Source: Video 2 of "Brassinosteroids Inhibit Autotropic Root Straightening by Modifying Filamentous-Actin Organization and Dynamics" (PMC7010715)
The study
The authors treat maize and barrel medic (Medicago truncatula) seedlings with the brassinosteroid epi-brassinolide (eBL) or the actin inhibitor latrunculin B, follow root bending with and without a rotating clinostat, and examine filamentous actin (F-actin) in fixed and living cells.

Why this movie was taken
It is the eBL-treated half of a pair; the other movie shows solvent (DMSO) control cells. Seedlings were grown in darkness for 3-5 days, and their hypocotyls were incubated in eBL for 1 h (5 µM in the movie legend, 500 nM in the methods). Epidermal cells next to the hook express UBQ10:Lifeact-mGFP, which labels F-actin (green). Single view, spinning-disk confocal, 100x oil objective, one frame per second for 1 min. No clock, label or scale bar is visible in the frames supplied; the treatment is assigned from the file number.

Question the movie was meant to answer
How does the F-actin in these cells behave over one minute after eBL treatment, for comparison with control cells?

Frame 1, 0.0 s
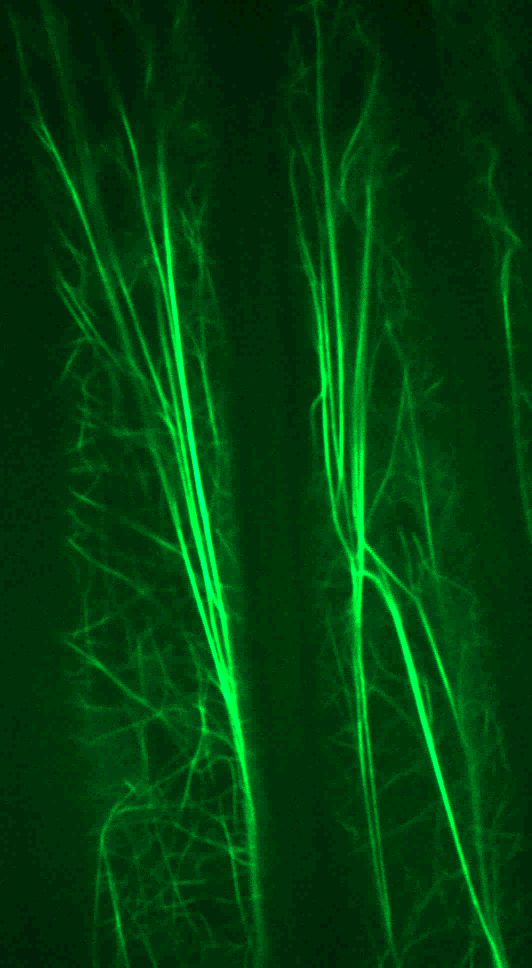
These are elongating epidermal cells beside the apical hook of a dark-grown hypocotyl, two in good view and part of a third, with Lifeact-mGFP binding their F-actin. In plant cells generally, actin forms two connected populations. Thick cables, crosslinked by proteins such as villins and fimbrins, serve as tracks along which myosin XI drives organelles and cytoplasmic streaming. Finer cortical filaments grow quickly, are severed by ADF/cofilin and are replaced within seconds to minutes, helping to position secretory traffic for growth. Brassinosteroids promote elongation and have been linked to actin organisation through auxin transport. The eBL has already acted for an hour, so the movie tests how the treated array behaves, not its initial response.

Both populations are present now. In each of the two main cells, several cables run roughly along the long axis, merging into a strong bundle in one cell and meeting at a branched junction in the other, where they probably share transvacuolar or cortical cytoplasmic strands. Between the cables, the first cell holds a sparse, randomly oriented mesh of fine filaments, densest toward one end; the second has less of it in focus. The cells therefore retain substantial F-actin, but one frame cannot show turnover, or whether eBL produced this balance without the DMSO control.

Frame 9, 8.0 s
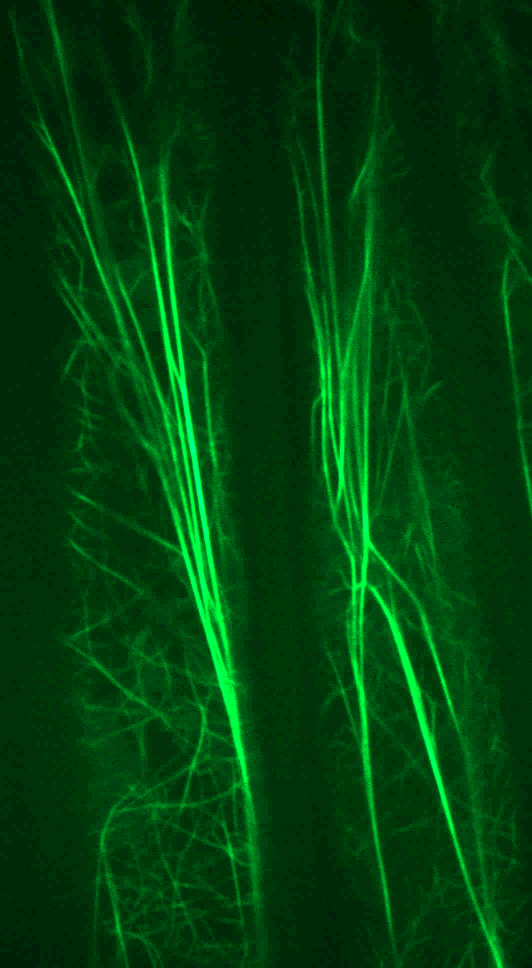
The actin cables are being rearranged within seconds while their overall layout holds, which points to sliding, bundling and unbundling rather than wholesale disassembly. In the second cell, the compact junction loosens progressively from about 4 s. By 8 s its strands stand apart, joined by a short bridge, and the thick cable on the hook-ward or opposite side of it has frayed into several fainter strands, while the paired strands beyond the junction have drawn together. In the first cell, a neighbouring cable now meets the main bundle in a Y, probably by lateral movement and zippering. Myosin-driven cytoplasmic flow pulling on crosslinked cables could produce both changes, although neither myosin nor flow is labelled, and strands shifting through the focal plane could contribute.

The fine mesh is mixed: several oblique filaments on the first cell's outer flank persist, while short filaments near the second cell's junction disappear or change position, consistent with local turnover. The treated array is thus clearly mobile, but whether eBL changed its rate needs the DMSO comparison.

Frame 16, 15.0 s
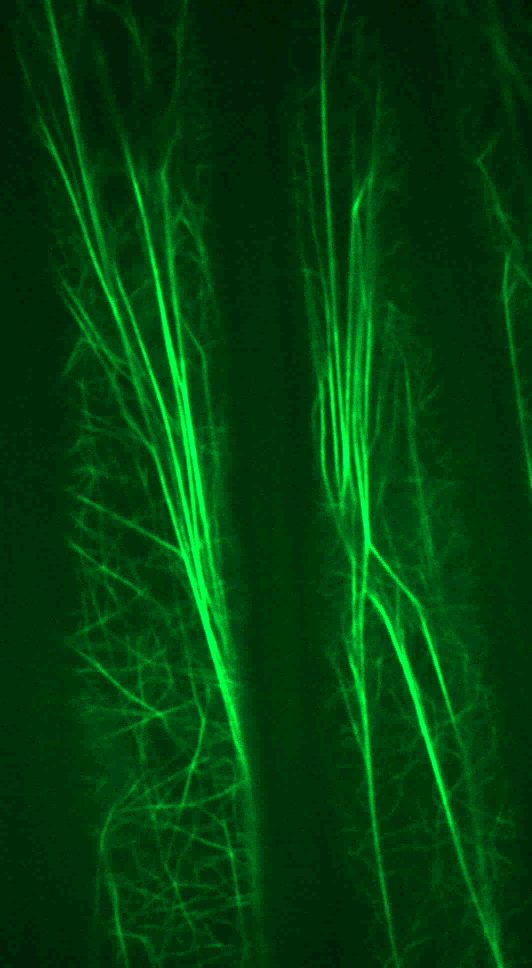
In the second cell the cables are sorting into a more parallel array while some of their links weaken. A strand that ran obliquely between two cable groups above the junction swings into line over about 4 s, and by 15 s it lies among several nearly parallel cables. Lateral sliding and crosslinking, probably driven by myosin-dependent flow, would explain this without much new polymerisation. The short bridge at the junction fades by about 12 s, and the strand joining the outer group to the junction dims progressively. The ends of that group barely recoil, so severing of a taut link is not the obvious explanation; unbundling or movement out of focus is as likely.

In the first cell, cables also shift in depth. On the outer side, a cable that was broad and blurred sharpens and roughly doubles in brightness by 15 s, as expected of a strand coming into focus, while the upper part of another cable dims and the main bundle holds. The oblique filaments on the outer flank persist, whereas a crossing pair of fine filaments in the second cell largely vanishes, so stability differs sharply between neighbouring filaments.

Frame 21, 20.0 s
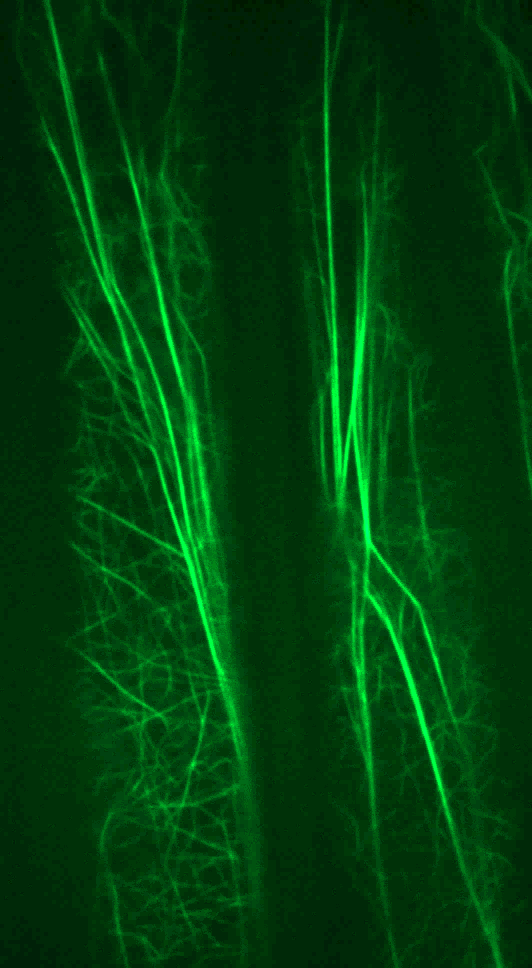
In the second cell, the near-parallel cables zipper into fewer, thicker bundles, so the array seen at 15 s was a passing stage. The kinked end of a middle cable straightens by about 17 s as the cable swings toward its neighbour, and they coalesce by 18 s. The thick bundle then slides lengthwise: its bright trailing end moves toward the junction by roughly a third of a cell width within 2 s, the point of contact advances the same way, and an oblique strand still links to the other group. Neighbouring cables keep their place, so a general focus shift would not explain this. Myosin-dependent sliding has been proposed to remodel cortical actin in other plant cells (PMC3426786) and could act here, with crosslinkers such as villins holding the strands. Strands in the other group also merge. A bundle can brighten by pooling existing filaments, without new polymerisation.

The first cell shifts the other way: from about 17 s its main bundle thins, and one component dims and blurs along the inner side. Unbundling with movement out of focus fits better than uniform bleaching, since neighbouring cables stay bright. Its oblique flank filaments persist, so the cables are rearranging faster than these filaments.

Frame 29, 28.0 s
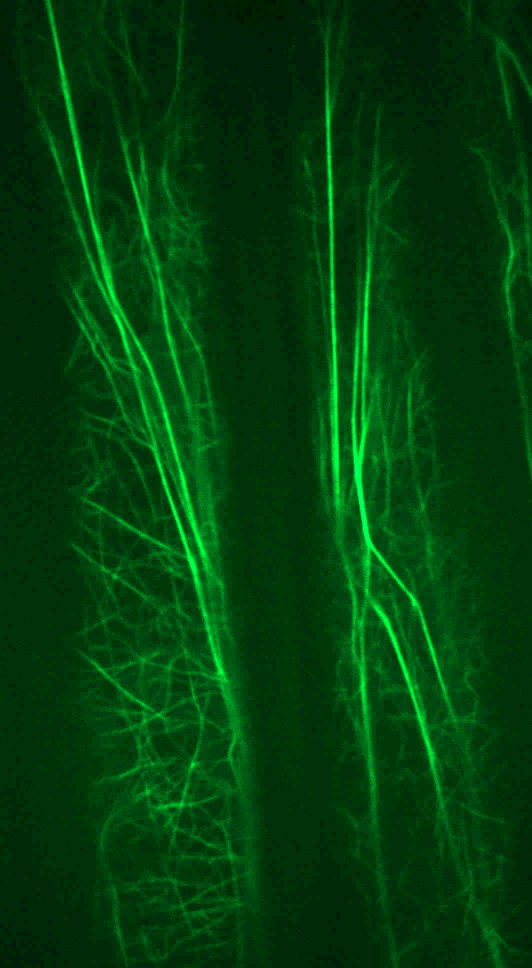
In the second cell the thick bundle keeps sliding toward the junction, so the cables move lengthwise as well as zippering. Its trailing end travels steadily, a little over half a cell width between 20 and 27 s, and its crossing with its partner moves the same way. From about 24 s strands separate behind it; another strand brightens alongside, and by 28 s two near-parallel cables join in a narrow Y. Contact between these cables is therefore lost within about ten seconds, which fits weak crosslinking under a directed pull, probably from myosin or flow. The oblique link to the neighbouring group fades from about 25 s and is almost gone by 28 s, without obvious recoil of the cables. Sliding out of focus, unbundling or disassembly could all explain it. Beyond the junction, the thick branch also splits and thins.

In the first cell the inner-side cable keeps dimming and splits near its upper end, while the lower main bundle acquires a small kink by 27 s, perhaps from slack or local pulling. The oblique flank filaments still persist, although the fine mesh around them keeps changing.

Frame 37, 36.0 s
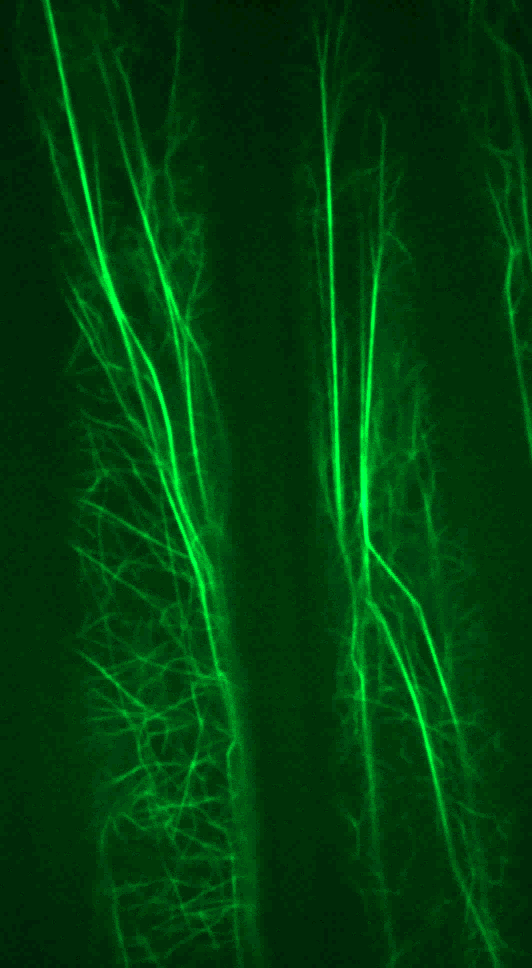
In the second cell two near-parallel cables are bundling where an earlier bundle has just come apart, so contacts are remade here within about 20 s. They need not be the same partners, because the bundle formed at 18 s had slid on toward the junction and another strand brightened behind it. The narrow Y starts closing at about 32 s. Its contact point moves away from the junction, and by 36 s a single straighter, thicker bundle runs into a sharper bend. Crosslinkers probably capture the strands as flow or myosin pulling brings them together, so the array fluctuates rather than steadily bundling.

In the first cell the inner-side cable recovers. It brightens from about 31 s, and its visible end advances steadily along the cell, by about half a cell width over 5-6 s, toward the same end of the field as the bundle that slid in the second cell and at a similar speed. By 35-36 s its upper part converges with a finer inner strand. Lengthwise sliding or a progressive return to focus would explain this; both fit better than whole-cable disassembly followed by new polymerisation. The main bundle's inner strand bows as it meets its neighbour, suggesting slack or lateral push. The small kink below and the oblique flank filaments persist, so anchoring probably differs locally.

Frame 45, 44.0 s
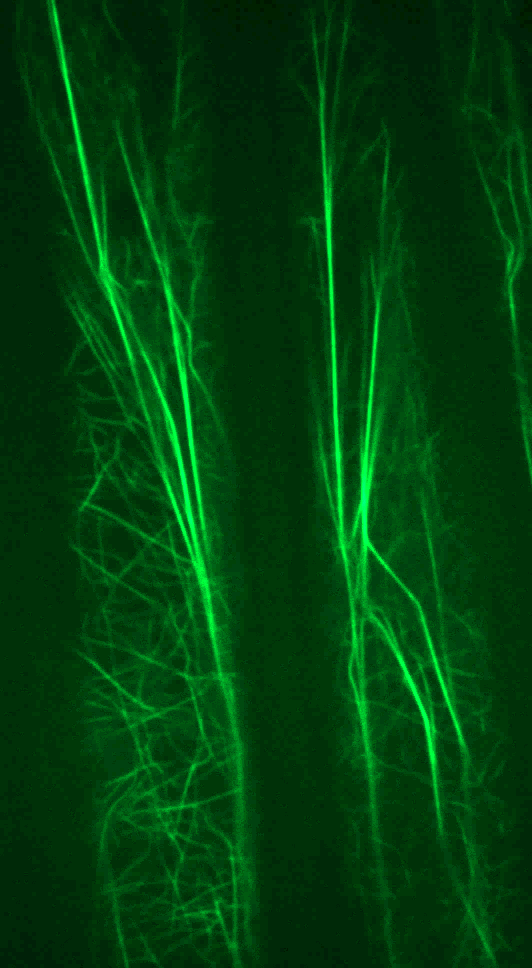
In the first cell, the cables draw together along straighter paths, probably because tension takes up slack. The main bundle's bowed inner strand stays bent until about 41 s, then is nearly straight by 43-44 s, and the small kink below it is also gone. Meanwhile, the inner-side cable strengthens and swings in to join the main bundle, fitting re-bundling of existing filaments. Myosin pulling or flow could drive this.

The second cell re-forms a link: from 37 s an oblique strand reappears just above the junction and reaches toward the neighbouring cable group. Its return close to where the earlier link faded makes permanent disassembly there less likely. The newly closed bundle is already fraying above the junction by 43-44 s.

Beyond the junction, the thick branch splits and bends more sharply, and its far part dims where it had been continuous. Severing is possible, but unbundling or movement out of focus would look similar. The oblique flank filaments mostly persist, some fainter.

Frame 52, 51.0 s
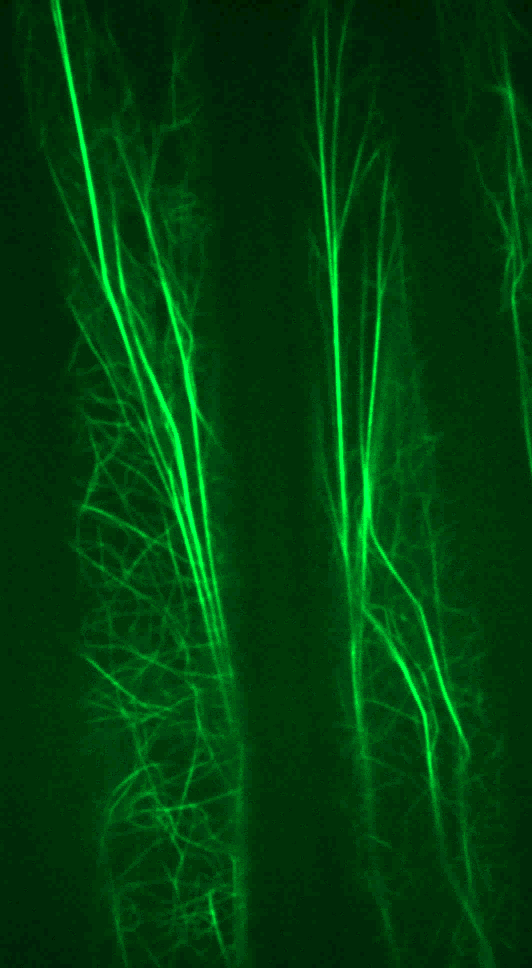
The first cell's cables are opening again, so the convergence at 44 s was another transient state. A short strand joined to the main bundle at a Y becomes, by 45 s, a curved bridge sagging toward the inner-side cable. This link is largely gone by 48 s, leaving a strand running alongside the bundle. A bend like that suggests a slack filament pushed or carried by flow, rather than a taut tether, before it unbundles, is severed or leaves focus.

Farther along, the merged cables separate into three near-parallel strands and their meeting zone moves away from the upper junction. The bundle beyond it dims, probably through unbundling and a focal shift. A fine inner strand meanwhile draws closer to its cable, so zipping and unzipping coexist in one cell.

In the second cell, an oblique strand joins the upper part of the outer cable in a Y by about 50 s, while the branches beyond the junction stay split and the thick branch's far end fades further. The main oblique flank filaments persist, but some neighbouring fine strands disappear.

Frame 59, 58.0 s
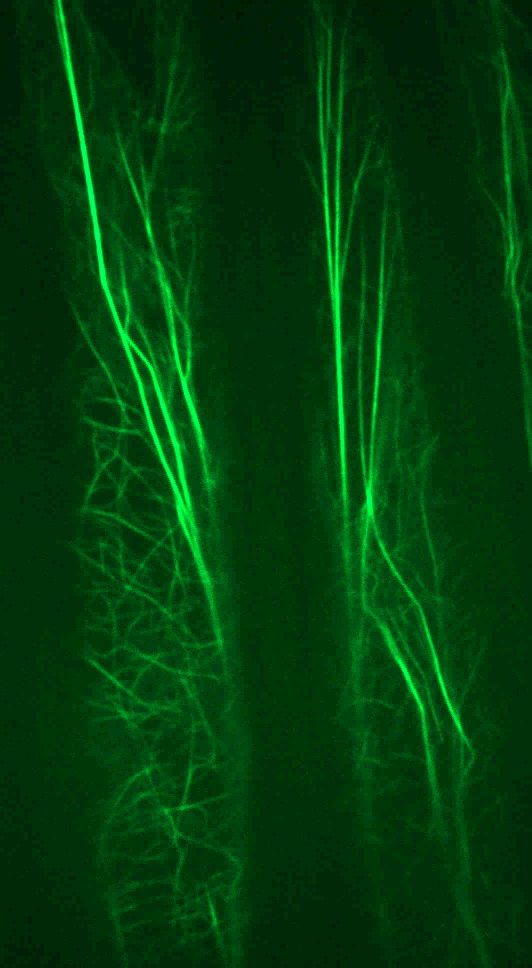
The first cell is bundling again and appears to be shifting its bundling between cables: the lower part of the inner-side cable fades from view while a fainter strand on the outer side of the main bundle strengthens. From about 53 s this strand brightens into a cable. By 56-58 s it has merged with its neighbour well above the earlier meeting zone, and a zigzag link joins the two near the upper junction. The lower inner-side cable dims from 52 s until its visible part ends abruptly, without obvious recoil. It recovered after similar dimming earlier, so unbundling or leaving focus is more likely than severing, though severing remains possible.

In the second cell, the group above the junction resolves into two near-parallel strands, and the cable on the other side dims below the junction.

The main oblique flank filaments persist to the end of this interval while shorter neighbours change. Over the minute, these treated cells mostly reshuffle existing cables around a lasting layout; whether eBL alters that tempo still depends on the DMSO cells.

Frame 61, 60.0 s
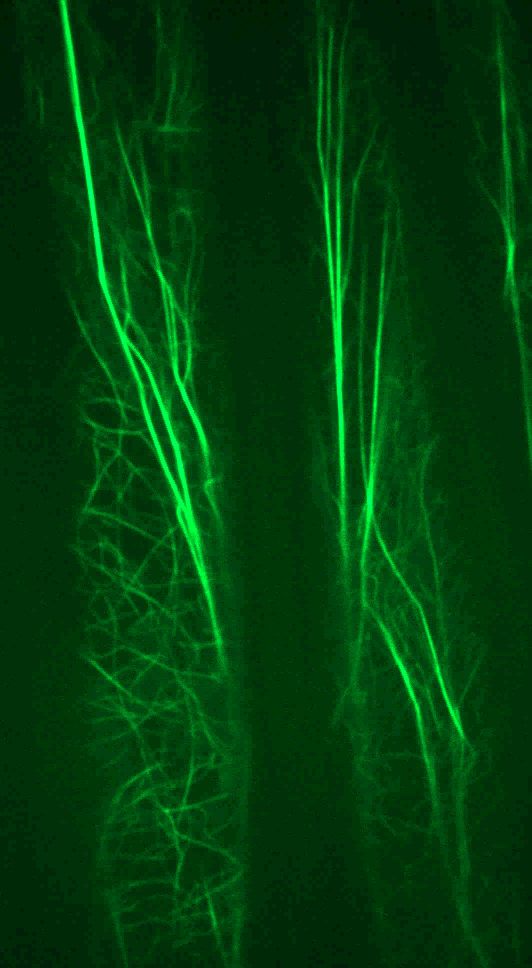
The first cell's inner-side cable now shows a continuation past its apparent end: a small hook sharpens there by 59 s, and by 60 s a faint strand runs beyond it. This weakens the case for severing; the hook is probably a slack or buckled stretch, or a crossing filament, coming into focus. Higher up, the same cable splits into two near-parallel strands beside a bowed one, while a small loop opens where the main cables merge. Bundling and unbundling thus continue side by side.

In the second cell, the cable that dimmed below the junction stays dim along its former course, but a faint strand near the junction sharpens and veers outward from that course. It could be a remnant cable that has shifted sideways, or a different filament coming into focus. In the third cell, wavy strands draw into a compact crossing.

The main oblique flank filaments persist. The minute ends with the array still rearranging. Compared with the start, both cells show less cable length in focus beyond their meeting zones, while the first cell's upper cable is brighter, so cables shifting in depth may explain the difference and a net loss of F-actin is not shown. Attributing any of this to eBL needs the DMSO cells.

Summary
These elongating epidermal cells keep a lasting actin layout while continually rearranging its parts. Long cables, which in plant cells generally carry myosin-driven traffic, pass through a finer, more dynamic mesh. In the second cell, the compact junction loosens from 4-8 s and its cables become near-parallel by 15 s. Two coalesce at about 18 s, and the thick bundle then slides lengthwise toward the junction, its trailing end covering a little over half a cell width between 20 and 27 s. Strands part behind it by 28 s, a pair bundles again by 36 s, and that bundle frays by 43-44 s. In the first cell, one cable's visible end advances at a similar speed at 31-36 s; cables converge by 44 s, separate by 51 s and partly re-bundle by 56-58 s. Sliding and reversible crosslinking, probably with myosin pulling or flow, explain this better than wholesale polymerisation. Several oblique flank filaments persist while short neighbours change. Between 0 and 60 s both cells lose visible cable length beyond their meeting zones, while the first cell's upper outer cable sharpens out of a blur and its flank mesh becomes denser, mostly within the first 20 s. Cables moving in depth, or a focal shift, could cause all of these, so net change in F-actin remains unresolved.

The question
The movie answers this partly. After eBL, F-actin remains abundant and highly mobile: cables slide, bend, bundle and unbundle within seconds to about 20 s, and fine filaments change around more stable ones. The 15, 36, 51 and 60 s frames show the reorganisation against 0 s; the second cell at 18, 28 and 36 s shows bundles forming, parting and forming again. The paired DMSO movie shows cables bending and coalescing in much the same way, so this behaviour is not peculiar to eBL. Local patterns there changed at least as fast (median similarity after 10 s about 0.5, against 0.6 with eBL), which gives no sign that the treated cells rearrange faster. The DMSO cells show fine filaments across more of the cell face, but with one field per treatment and different focal planes this cannot be assigned to eBL. There are no pre-treatment frames, a single focal plane cannot separate turnover from movement in depth, and growth or gravity responses were not observed.

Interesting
First, the second cell's outer branch keeps a bend at nearly the same place from 0 to 60 s while cables around it move. The bend may mark an anchor, perhaps to the plasma membrane, ER or an organelle. The persistence is clear, the anchor a guess. Imaging with membrane and ER markers, then cutting the cable by laser on either side, would test it.

Second, cables slide lengthwise toward the same end in both cells while their contacts form and break, suggesting weak, reversible crosslinks under a directed pull. I am fairly confident of the sliding in the second cell, less so in the first, where a return to focus could mimic it, and least of the cause. Myosin XI or villin mutants, with organelle flow tracked alongside, could separate pulling from crosslinking.

Third, the first cell's flank mesh becomes denser as lower cables fade. This could be cable-to-mesh remodelling, including a response of dark-grown tissue to the imaging light, but a focal shift is more likely, because a blurred upper cable sharpens in the first 15 s. Confidence is low. Rapid z-stacks at different light doses, in eBL and DMSO cells, would distinguish these.

